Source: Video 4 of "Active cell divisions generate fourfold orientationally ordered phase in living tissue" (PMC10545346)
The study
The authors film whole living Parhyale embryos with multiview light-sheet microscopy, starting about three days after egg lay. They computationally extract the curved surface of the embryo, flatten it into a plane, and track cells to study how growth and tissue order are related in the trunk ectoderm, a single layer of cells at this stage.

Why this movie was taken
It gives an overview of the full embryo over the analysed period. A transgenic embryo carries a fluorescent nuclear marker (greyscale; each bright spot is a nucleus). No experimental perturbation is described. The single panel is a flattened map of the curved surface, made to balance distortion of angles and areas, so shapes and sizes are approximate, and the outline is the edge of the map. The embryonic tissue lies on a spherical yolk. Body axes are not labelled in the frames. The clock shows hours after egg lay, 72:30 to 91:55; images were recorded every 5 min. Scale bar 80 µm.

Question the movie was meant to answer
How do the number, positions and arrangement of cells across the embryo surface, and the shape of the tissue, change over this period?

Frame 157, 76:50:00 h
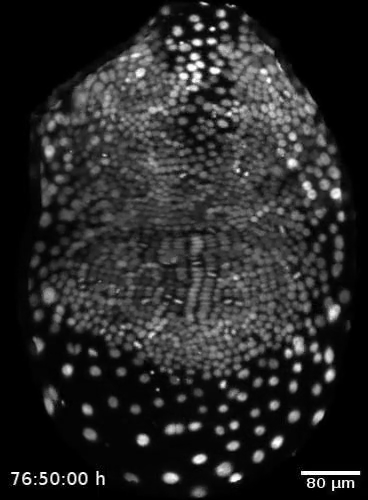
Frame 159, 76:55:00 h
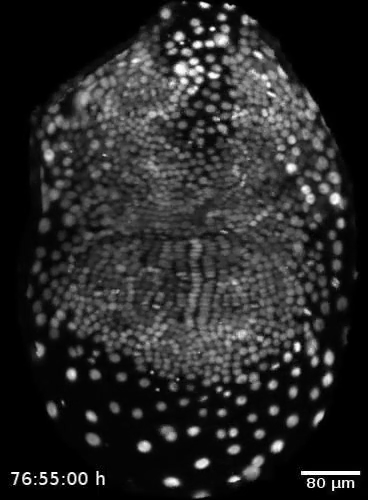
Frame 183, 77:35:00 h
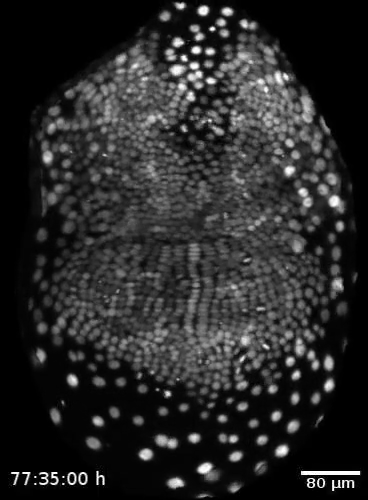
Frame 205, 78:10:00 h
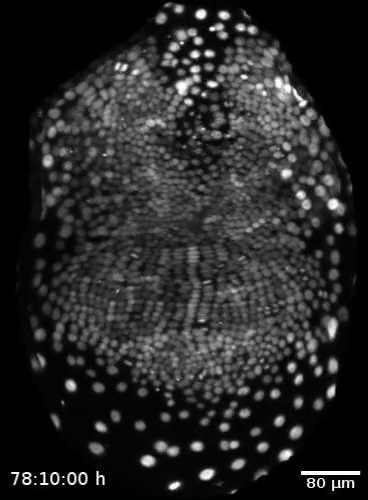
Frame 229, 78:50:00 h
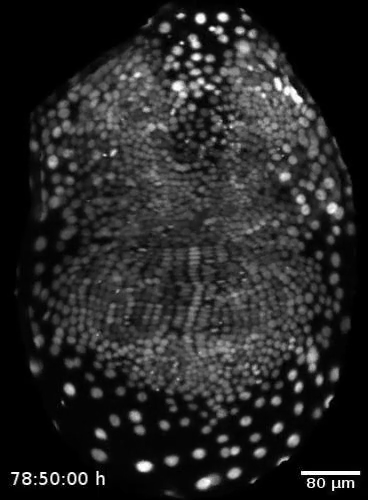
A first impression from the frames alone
The ectoderm settles into a near-square, four-fold lattice and keeps it while dividing. Seen: nuclei become ordered along two roughly perpendicular directions (rows and files), and neighbouring divisions at about 83:25-83:35 leave a two-by-two block. The rear grid is still readable at 90:30. Established: unconstrained proliferating epithelia usually pack mainly as hexagons, and random division orientation disorders them. Inference: division with a tightly fixed axis may build and restore four-fold order instead of destroying it. Mixed-orientation zones behind the ladder stay irregular until recruited, which fits.

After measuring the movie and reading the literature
Oriented divisions accompany a square cell grid
In this shrimp-like embryo the trunk skin cells settle into a square-like grid while most of them divide along the body axis; this is the headline result of the source paper, and the order weakens again later.

What this movie cannot show comes first. No division was blocked and no spindle axis randomised, so it cannot prove that oriented division causes the grid; I also did not average order around individual divisions.

The grid itself is real. The detector recovered synthetic hexagonal and square lattices correctly and found neither order in random spaced points. In the trunk ladder, fourfold order exceeded sixfold order at 91 of 91 sampled time points from 77 h on, and at 2 of 27 before. It rose from 0.05 to 0.44 at 86-89 h. Stretching the map did not remove the peak, and the conformal map in Video 3, apparently the same embryo, gave the same course. At the peak orientation agreed across the ladder; early it did not extend beyond nearest neighbours.

Division axes fit. In the ladder 172 of 206 mitotic plates indicated division within 30 degrees of the body axis, against 46 of 91 in the unorganised zone behind. Plates were already axial before order was high. After about 86 h the ladder's axial share fell to 27 of 43 and order began to weaken. The described two-by-two block is one event, followed from tilted plate to four daughters still recognisable at frame 451.

Some measurements go against a simple reading. 'Keeps it' is only partly right: order falls to 0.37 by the end, and further in the paper's four-embryo curve. The zone behind becomes weakly fourfold late (0.20), although 19 of 22 late plates there were already axial. The published per-parasegment plots show a clear rise in five of seven; the second rises slowly and the most anterior falls from about 0.5. The published axis-versus-strain histogram is broadly peaked, so mechanical alignment is weak rather than absent.

The source paper's title makes this claim. It plots fourfold and sixfold order, division axes, plate rotation and defect climb, and its vertex model yields order only when division axes are concentrated. Random timing still ends near the same order. An earlier lineage paper already described the grid, its two longitudinal division rounds and its later disruption.

I put oriented division as the main builder at about 85%. Row assembly before division, or junctional myosin, remains the main rival. Nothing in the finding goes beyond the source paper.

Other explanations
1. Map distortion: unlikely (3%). Stretch test and conformal Video 3 keep psi4 well above psi6 at the peak, though stretch alters its size and the 78-80 h signal is weak at 0.75. 
2. Detector or pixel-grid artefact: unlikely (2%). Synthetic hexagonal and random fields gave no psi4. 
3. Row assembly or junctional myosin makes the squares, and division merely accompanies: about 10-15%. For: rows precede division; the authors leave myosin open; the late zone behind the ladder. Against: authors report new rows lack fourfold order, which increases during the waves (Fig. S10 C-G). 
4. Wave timing rather than orientation: unlikely as a requirement; simulations end at 0.40 with waves and 0.41 with random timing. 
5. Strain or cell shape sets the axis: authors say not predictive, but Fig. S20A shows a broad peak of division axes about the strain-rate axis, so weak alignment exists. This would concern what orients division, not whether oriented division builds order.

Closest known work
PMC10545346 (opened; the source paper): same embryo series, phenomenon, order parameter and explanation. Nothing is left as new. 
PMC5929908 (passages opened; eLife 2018): Parhyale ectoderm grid of rows and columns, two rounds of longitudinal divisions per row sweeping medial to lateral, later divisions disrupting the regularity; in the limb primordium only longitudinal divisions at 73-84 h. The passages read do not measure bond-orientational order. 
PMC5688757 (abstract only): row-and-column photoreceptor lattice in fish retina, linked to anisotropic tension; different tissue and mechanism.

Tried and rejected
Map stretch, detector bias and equal sixfold order as explanations. The cluster at x 200-290, y 290-360 was a messy division group; the clean two-by-two event is further lateral. A check returned no output and was rerun faster as a check. Plate counts use bright elongated blobs; the known event is recovered at 1.6 degrees but as one merged blob (aspect 4.4), so counts are plates or plate groups, not a full division census, and bright debris or separating daughters may be included. Dot counts in Video 5 rise from 7 to 100, but rows are added over time and dots may merge. Region limits were set by eye and interpolated.

